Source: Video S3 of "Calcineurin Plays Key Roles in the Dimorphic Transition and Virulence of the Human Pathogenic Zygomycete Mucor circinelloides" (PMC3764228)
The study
Mucor circinelloides is a human-pathogenic zygomycete that can grow either as hyphae (filaments) or as yeast (budding cells), depending on conditions such as oxygen and carbon dioxide. The authors use inhibitors and gene disruption to test what the phosphatase calcineurin does in growth form and virulence.

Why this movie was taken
It shows growth of strain MSL7 (cnbRΔ1), in which the cnbR gene, encoding the only calcineurin regulatory B subunit, is replaced by the pyrG marker. Companion movies show wild type with and without the calcineurin inhibitor FK506. Here the mutant is on YPD medium; the caption mentions no drug. The view is a single greyscale panel that looks like transmitted light, with no fluorescent marker mentioned. Playback is stated as 900× real speed; the methods give one image every 30 s, played at 30 frames per second, for time-lapses of other strains, so this probably applies here too. No clock or scale bar is visible in the two frames seen, and no scale is stated.

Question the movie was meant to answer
How does a cell lacking the calcineurin B subunit grow on this medium, and what form does it take over time?

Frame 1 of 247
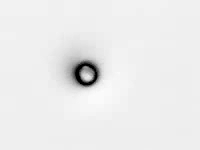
A single Mucor cell sits alone on rich YPD medium, still round and unpolarised, with a smooth outline that carries neither a bud nor a germ tube. It is probably a rounded yeast cell: Mucor makes its asexual spores on hyphae, and cnbR mutants grow only as yeast unless they pick up suppressor mutations (PMC6989107). One frame cannot tell resting from already swelling. The heavy dark rim is largely refraction at the cell's edge, so it does not measure wall thickness.

In Mucor generally, a germinating cell takes up water, swells by adding wall all over its surface, then chooses between two programmes. In air it usually concentrates secretion and wall synthesis at one or a few sites and extends hyphae; wild-type cells in the companion movies send out up to three. Low oxygen with high carbon dioxide favours budding, where growth sites stay rounded and are repeatedly renewed.

Calcineurin is a phosphatase that couples calcium signals to such decisions. Its catalytic A subunit needs calcium–calmodulin and the calcium-binding B subunit to work. Because cnbR encodes the only B subunit, this mutant should lack calcineurin activity whichever of its three A subunits it uses, a genetic counterpart to FK506 inhibition. The test is whether growth sites, once started, keep elongating as tips or round up into buds; this frame does not yet favour either.

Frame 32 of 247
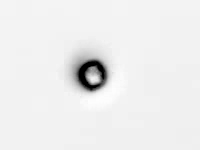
The mutant cell is alive and growing isotropically: it enlarges steadily, by about a fifth in diameter over roughly 15 minutes, if images are 30 s apart. If it stays near-spherical, that is about a 1.7-fold rise in volume, though refraction at the edge makes the figure approximate. The cell was therefore not dormant, or did not stay so. Turgor from water uptake probably stretches the wall while secretory vesicles deliver new membrane and wall enzymes around the surface, so losing the calcineurin B subunit does not block this phase.

Towards the end, the outline becomes less circular, with slight bulges at two separate places on the periphery. These may be the first sites where secretion is being focused and the wall is yielding locally. More than one site would suit the multipolar budding known in Mucor yeast, but Mucor can also send out more than one germ tube, and the bulges are too shallow to tell buds from germ tubes. Refraction at the rim could exaggerate them.

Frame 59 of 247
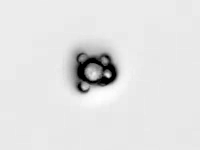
The mutant cell is budding from several sites at once, so the earlier bulges now read as bud initials, not germ tubes. Within the first 2 minutes (at 30 s per image) the outline carries three bulges together. It then rearranges abruptly between two successive images, too fast for growth: the cell probably rolled, or its contact with the thin liquid film changed. After that one side of the mother draws out to a point while two small, faint buds stand out elsewhere, a fourth appears about 4 minutes later, and a fifth may be forming beside the first. The buds round up while the mother barely enlarges, so growth has moved from the whole surface to the buds.

Secretion is probably focused at each site just long enough to break through, then spreads over the bud surface, giving a sphere instead of a tube. In baker's yeast, polarity sites compete until one wins; here several persist together, as in Mucor yeast generally. The first bud's neck appears to narrow, but whether a septum has closed it is unresolved. Without calcineurin B, the cell can still establish polarity, but no bud has become a sustained hyphal tip.

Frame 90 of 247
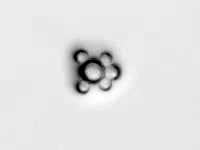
The mutant cell keeps feeding several buds at once, and none has turned into a hypha. The suspected fifth bud is now confirmed, but mostly by being uncovered: it sits as a pale cap beside the first bud until the dark refraction over it clears within about 2 minutes (at 30 s per image). A few minutes later it moves outward between two images and becomes a distinct sphere, a little smaller than the others. That step is too quick for growth, so the bud probably rolled into view or the liquid film around it shifted. The other buds enlarge only slightly and stay round, and the mother hardly changes in size. Cytoplasm flowing from the mother probably supports this growth, with secretion spread around each bud instead of held at a tip.

The mother's edge can now be followed as a curved boundary against the first bud. Because it appears with the same sudden clearing, it does not date the closing of a septum; it could be a septum or just overlapping walls. The clearing also exaggerates the first bud's apparent growth. None of the five has visibly detached. In other work this mutant stays yeast even in air (PMC6989107), which fits buds that round up instead of elongating.

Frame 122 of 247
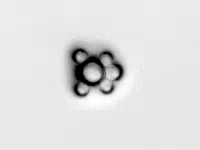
The mutant cluster adds no new bud in this interval and is swelling instead. Over about 16 minutes (at 30 s per image) the mother enlarges by roughly a tenth in diameter, and the buds by anything from a few percent to about a tenth. The mother is therefore no longer nearly static, and wall synthesis seems to have resumed around its surface. Its thickening dark rim could exaggerate this, but its bright interior also widens and the buds move apart, as expected if their bases ride on an expanding wall.

Every bud stays round, with no pointed apex and no second-generation bud, so secretion is probably still dispersed. In Mucor generally, yeast cells are multinucleate, so one mother can supply nuclei to several buds; nuclei are not visible here.

The curved boundary beside the first bud persists, which fits a septum, but overlapping walls still could explain it. Because mother and buds grow together, growth alone cannot tell whether the buds are still fed by the mother or already independent.

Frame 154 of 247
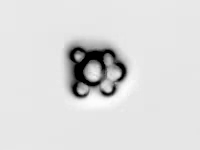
The mutant mother cell is probably starting another bud. Over about 16 minutes (at 30 s per image), its margin between two neighbouring buds pushes outward fairly steadily and fills the notch between them. In the second half the mother's bright interior lengthens in the same direction, which suggests local wall yielding instead of even swelling. The bulge is broad and dark, with no neck yet, so uneven mother growth or a bud rising out of focus could also explain it. The neighbouring bud looks narrower, probably because the bulge's dark refraction covers part of it.

The five existing buds stay round and attached and continue to enlarge slightly. The cluster widens by roughly a tenth, again without a hyphal tip. If the bulge is a bud, the mother can still refocus secretion at a fresh site after its earlier buds have formed, consistent with calcineurin B being dispensable for starting polarity.

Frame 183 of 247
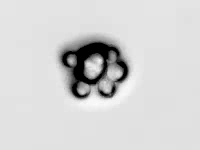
The mutant mother cell is now growing mainly on one side, about twice as fast there as before. Over about 15 minutes (at 30 s per image), the bulge between two buds rises steadily into a broad dome. The nearer bud is pushed outward throughout and, in the second half, also swings around the mother, while the two buds on the opposite side hardly move. Turgor is therefore probably stretching a softened region of wall that reaches close to the buds' bases, with secretion directed there.

The dome is much wider than the earlier bud initials and still has no neck, which weakens my reading of it as an ordinary sixth bud. A large bud, a broad outgrowth or lopsided swelling all remain possible, but it has no narrow hyphal apex.

The five attached buds enlarge little. The mother's interior becomes angular and mottled, perhaps from vacuoles or changed refraction through the deforming cell. One bud's outer edge turns uneven only at the end, too briefly to call a second-generation bud.

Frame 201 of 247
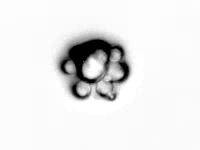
The mutant has begun a second generation of budding: a daughter bud is now growing its own bud. The unevenness I called too brief at its outer edge sharpens into a point, then becomes a small knob with its own bright interior, within about 9 minutes (at 30 s per image). The daughter can therefore polarise growth itself, although this does not show that a septum separates it from the mother. The knob is short and rounded at its end, so it looks like a bud, not a hypha, but it is very young.

The mother's dome gains a blunt shoulder beside the nearest bud. That bud creeps aside for about 2.5 minutes, then jumps about twice as far between two successive images and stops, and the shoulder and the mother's changed interior appear at the same moment. Wall growth could not do this in 30 s; the crowded cells probably slipped or rolled as pressure built, exposing a shoulder that was already there. A large bud partly hidden by the mother would fit, but no neck shows.

A small bright body also appears where the mother meets two daughters, and a faint pale patch in the gap between the budding daughter and its neighbour across from it. Either may be another bud, or just a gap between walls.

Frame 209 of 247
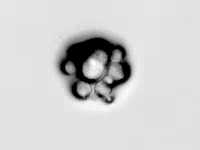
The second generation of budding is probably spreading to another daughter. Over about 4 minutes (at 30 s per image), the first, largest daughter pushes its margin toward the neighbour that carries the knob, most clearly in the second half, ending in a blunt corner. The small body between them grows larger and rounder over the same period. That weakens the idea of a mere gap between walls and favours a bud, perhaps arising from the first daughter, although its base is hidden.

The neighbour shifts away and looks narrower, so growing cells are probably pressing on it, with the advancing dark margin also hiding part of it. Its knob reaches slightly farther but stays short and round-ended, so secretion has still not been sustained at a hyphal tip. The mother's dome widens a little without a neck. The general dimming at the start darkens the rims, but these outlines keep changing after it.

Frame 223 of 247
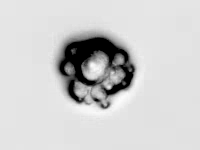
Second-generation budding is now spreading around the cluster, and the first, largest daughter is probably becoming multipolar. Over about 7 minutes (at 30 s per image), two small light-centred points appear near its outer margin. The one on the side away from the knob-bearing daughter grows into a tiny rounded knob, wedged against the next daughter so closely that either could be its parent; the point on the other side stays small. With the growing body at its inner side, the first daughter probably runs several polarity sites at once, as the mother did. On the far side of the knob-bearing daughter, the pale body between it and the next daughter becomes rounder and more distinct, probably another bud, though its parent is unclear. That next daughter shows a first tiny light point at its own outer corner.

The mother's shoulder gains a light centre, faint at first and then steadily larger, and its outline rounds out beside the nearest bud. Each rounded cell acts as a small lens, so this favours a separate large bud over the lopsided swelling I left open, although no neck shows.

The older knob lengthens slightly but keeps its rounded end. Without calcineurin B, polarity is started repeatedly, yet no site has become a hyphal tip.

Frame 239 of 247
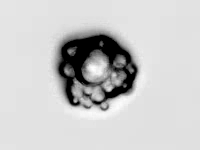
The mutant cluster is budding at many sites in parallel, and the mother's broad dome is probably resolving into two separate outgrowths. Over about 8 minutes (at 30 s per image), the shoulder's light centre widens. From about midway, a second one appears under the dome's peak and grows slowly, while the outline there rises. I read the dome as one structure, but two large buds side by side, partly hidden by the mother, now fit better; no neck shows, so this stays a guess.

Between the two daughters on the opposite side, the pale body rounds up into a bud-like sphere. From the start of the interval another body grows between them and the mother, and is distinct by midway. One of these daughters also enlarges a small knob at its outer corner.

The oldest second-generation knob becomes nearly spherical on a narrow base instead of lengthening, which confirms it as a bud. Secretion there probably spread around the bud surface after it broke through, so without calcineurin B the yeast form is passed on to the daughters.

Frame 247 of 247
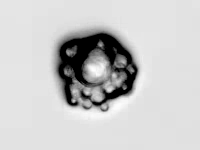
The mutant is still extending its existing buds as the movie ends, and the mother is probably feeding the outgrowth at the dome's peak. Over about 4 minutes (at 30 s per image), the light centre under the peak enlarges and the dome rises slightly, while the mother's bright interior tapers until the two nearly meet. That would fit an outgrowth still continuous with the mother, though two overlapping cells acting as lenses could look the same, and no neck is visible. A faint third light spot appears midway, between the peak and the nearest daughter, and persists; it could be another bud or a gap between walls.

On the opposite side, the two young bodies between the daughters become rounder and more distinct, and the oldest second-generation bud stays spherical and attached.

In about 2 hours, one cell has become a cluster with two bud generations and no hypha. In the companion movies, wild-type cells swell in the same way and then extend germ tubes, while FK506-treated wild type buds from several sites as here. Calcineurin B is therefore not needed for growth or for starting polarity, but is normally needed for sites to elongate as hyphae. It is not part of the indispensable tip machinery, because removing the amino acid permease BycA restores hyphae to a cnbR mutant (PMC6989107).

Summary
Lacking the only calcineurin regulatory subunit, one rounded Mucor cell, probably already a yeast cell, grew into an attached cluster of yeast-like cells. Times assume 30 s per image. During the first 15 minutes it swelled all round by about a fifth in diameter, probably as turgor stretched a wall being renewed over its surface. By 18 minutes it bulged at three sites, a fourth bud showed by 23 minutes and a fifth, partly hidden, by about 28; all five were distinct spheres by 41 minutes around a mother that was hardly enlarging. Secretion was probably focused long enough to start each bud, then spread around it. From about 45 to 61 minutes mother and buds enlarged together without new buds. The mother then pushed out a broad dome, clear by 91 minutes, that probably contains further large buds, though no neck was seen. By 100 minutes a daughter had its own bud, and by 123 minutes small buds had appeared around much of the cluster. Several sudden shifts happened within a single image interval; these are probably cells slipping or rolling, or changes in the surrounding liquid film, not growth. No daughter visibly detached. Septa, nuclei and polarity proteins could not be seen, so when daughters became independent is unknown.

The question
The mutant cell grows by swelling and then by multipolar budding, and it keeps the yeast form for about two hours. Frame 1 shows the single cell, frame 90 five round buds, frame 209 a second-generation bud, and frame 247 many buds and no hypha. The movie clearly answers what form this cell takes over that time. On its own it only partly answers what calcineurin does, because it shows one cell without wild type alongside. The companion movies supply the contrast: wild-type cells swell, then extend up to three germ tubes that become branching hyphae, while FK506-treated wild type buds from several sites like this mutant. Growth, the start of polarity and the use of several sites therefore do not need the B subunit; what differs is whether a site elongates or rounds up. Other work reports that cnbR mutants stay yeast even in air, but become hyphal when the amino acid permease gene bycA is also deleted (PMC6989107). Calcineurin thus seems to permit hyphal growth, partly by keeping bycA expression low, and is not itself essential to build a tip.

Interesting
First, several buds grow together from one mother. Wild-type cells also run more than one germ tube, so coexisting polarity sites look like a general Mucor trait that calcineurin loss leaves intact; perhaps no site depletes the shared machinery. I am confident of the budding but unsure of the mechanism. Imaging tagged Cdc42 or an exocyst protein in mutant and wild-type cells would test it.

Second, after the fifth bud, roughly an hour passes with no clear new bud except the mother's dome, and then several daughters bud within about 20 minutes. This could reflect a shared nuclear cycle, continuous cytoplasm, or simply similar growth rates. I am moderately sure of the timing, since hidden buds could have been missed. Labelled nuclei, a septum stain and photobleaching of cytoplasmic GFP across necks would separate these.

Third, the first daughter to bud is then only about two thirds as wide as the mother was when she first bulged. Bud initiation may not need a fixed size, or the founder may first have had to leave a resting state. Confidence is low to moderate because dark rims hide outlines. Volume measurements with a wall stain in many lineages would test it.

